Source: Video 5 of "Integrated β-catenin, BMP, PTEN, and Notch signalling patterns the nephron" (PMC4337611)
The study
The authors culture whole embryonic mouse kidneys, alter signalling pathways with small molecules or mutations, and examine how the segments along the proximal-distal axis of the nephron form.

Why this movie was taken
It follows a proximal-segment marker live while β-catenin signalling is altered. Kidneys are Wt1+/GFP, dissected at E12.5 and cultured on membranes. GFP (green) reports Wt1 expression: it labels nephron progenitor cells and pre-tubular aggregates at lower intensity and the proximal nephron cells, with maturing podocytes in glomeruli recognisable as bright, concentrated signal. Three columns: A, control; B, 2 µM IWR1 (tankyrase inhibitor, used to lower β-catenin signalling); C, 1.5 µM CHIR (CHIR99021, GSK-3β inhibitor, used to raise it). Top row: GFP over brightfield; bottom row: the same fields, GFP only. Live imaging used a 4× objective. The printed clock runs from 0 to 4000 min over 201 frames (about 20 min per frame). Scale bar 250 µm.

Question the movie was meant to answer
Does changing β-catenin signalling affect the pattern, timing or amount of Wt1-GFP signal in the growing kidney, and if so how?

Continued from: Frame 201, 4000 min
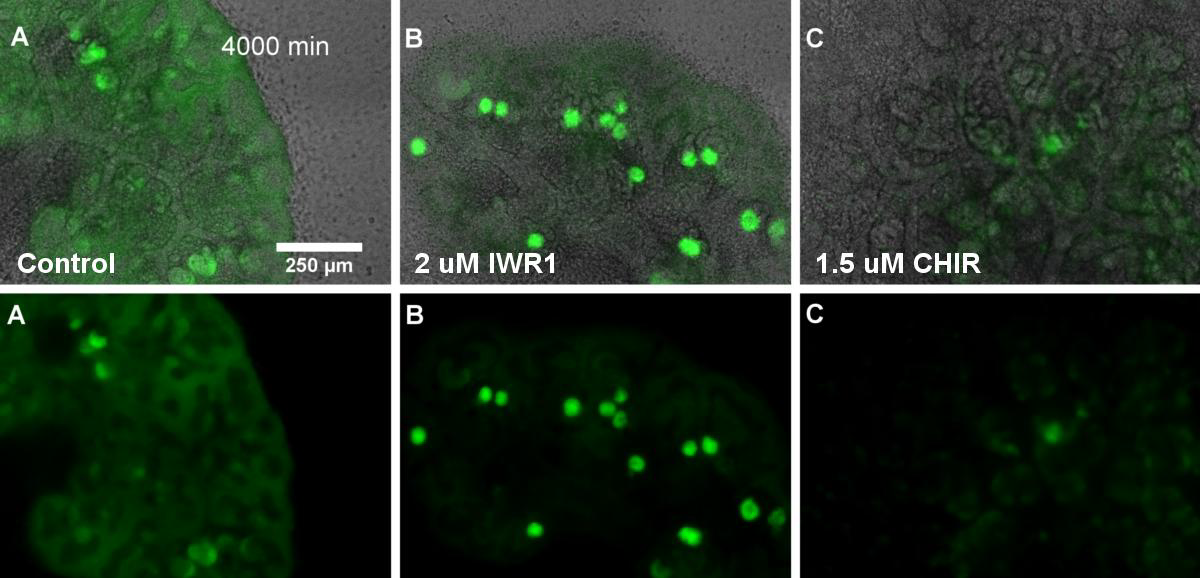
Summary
Bud tips induce surrounding Wt1-positive progenitors to aggregate and form nephrons; Wt1 then rises at the proximal end, where podocytes develop. At 0 min, Wt1 was broad in control and IWR1 kidneys, but the CHIR kidney already had compact foci, probably older aggregates or early nephrons. By 880 min, proximal crescents marked nephrons in all three, while caps of probable progenitors outlined bud branches in control and IWR1.

Under IWR1, crescents strengthened by 1340 min, compacted from 1840 min and became more than a dozen glomerulus-like clusters by 3340-4000 min. Caps became very faint. Control nephrons matured more unevenly, with fewer clusters in view, a marginal cup becoming a ring by 3340 min and a lasting progenitor mesh.

Under CHIR, caps faded and Wt1-poor rounded bodies, probably nephron-lineage aggregates, appeared by 1840 min. Of the two main crescents, one compacted into a focus about 50 µm across by 2840 min and persisted; the other dimmed to a faint streak. A smaller neighbour shrank to a speck, and the third main-row domain turned diffuse.

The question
Partly. Wt1-GFP pattern and amount differed strongly between conditions. With IWR1, proximal signal became abundant, bright and compact while the progenitor signal faded (1840, 3340 and 4000 min). With CHIR, progenitor signal fell, no new proximal domains lasted, and all but one of the followed early domains failed to become or remain compact (1340, 1840, 2840 and 4000 min). This supports a need for low β-catenin activity in proximal differentiation and maturation. Timing is less clear: IWR1 proximal domains advanced more uniformly than control, but starting stages differed. There is one kidney per condition, and the control and CHIR kidneys are only partly in view. GFP brightness also depends on packing, thickness and focus. Abrupt brightness steps shared by control and IWR1, and others in CHIR alone, are probably optical, so pattern is safer evidence than absolute amount. β-catenin activity itself was not shown.

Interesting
1. *Progenitor caps fade under IWR1 as proximal clusters mature.* The control's outer signal does not fall between 1840 and 2840 min, despite shared brightness steps, so bleaching alone is an unlikely cause. Progenitors may differentiate without adequate renewal, or simply lower Wt1. Confidence is moderate for the fading, low for depletion. Six2 lineage tracing, EdU and Six2 staining would distinguish them.

2. *Established CHIR nephrons have different fates.* One crescent compacts and persists, whereas another holds its form for over 2000 min and then fades. Nephron stage when β-catenin rises may matter, or some cells may die or disperse; long-lived GFP could hide an earlier fall in transcription. Confidence is high for the different fates, low for their cause. Stage-matched CHIR addition and washout, nascent Wt1 RNA and cleaved caspase-3 would test this.

3. *Rounded, Wt1-poor bodies fill the CHIR periphery.* In the same study's companion movies, similar bodies under CHIR carry the Six2-lineage label while the Six2 reporter is lost, and later express Lgr5. Initiation probably continues while progenitor renewal and proximal patterning fail, perhaps with a shift toward distal identity. Six2 also falls when E12.5 kidneys are treated with CHIR in other work (PMC11416353), but stabilised β-catenin in mouse nephrons promoted no particular segment (PMC6828815). Confidence is high that the bodies are present, moderate that they are nephron lineage, low for distal fate. Wt1, Jag1, Lhx1 and Lgr5 staining in Six2-lineage kidneys would test it.

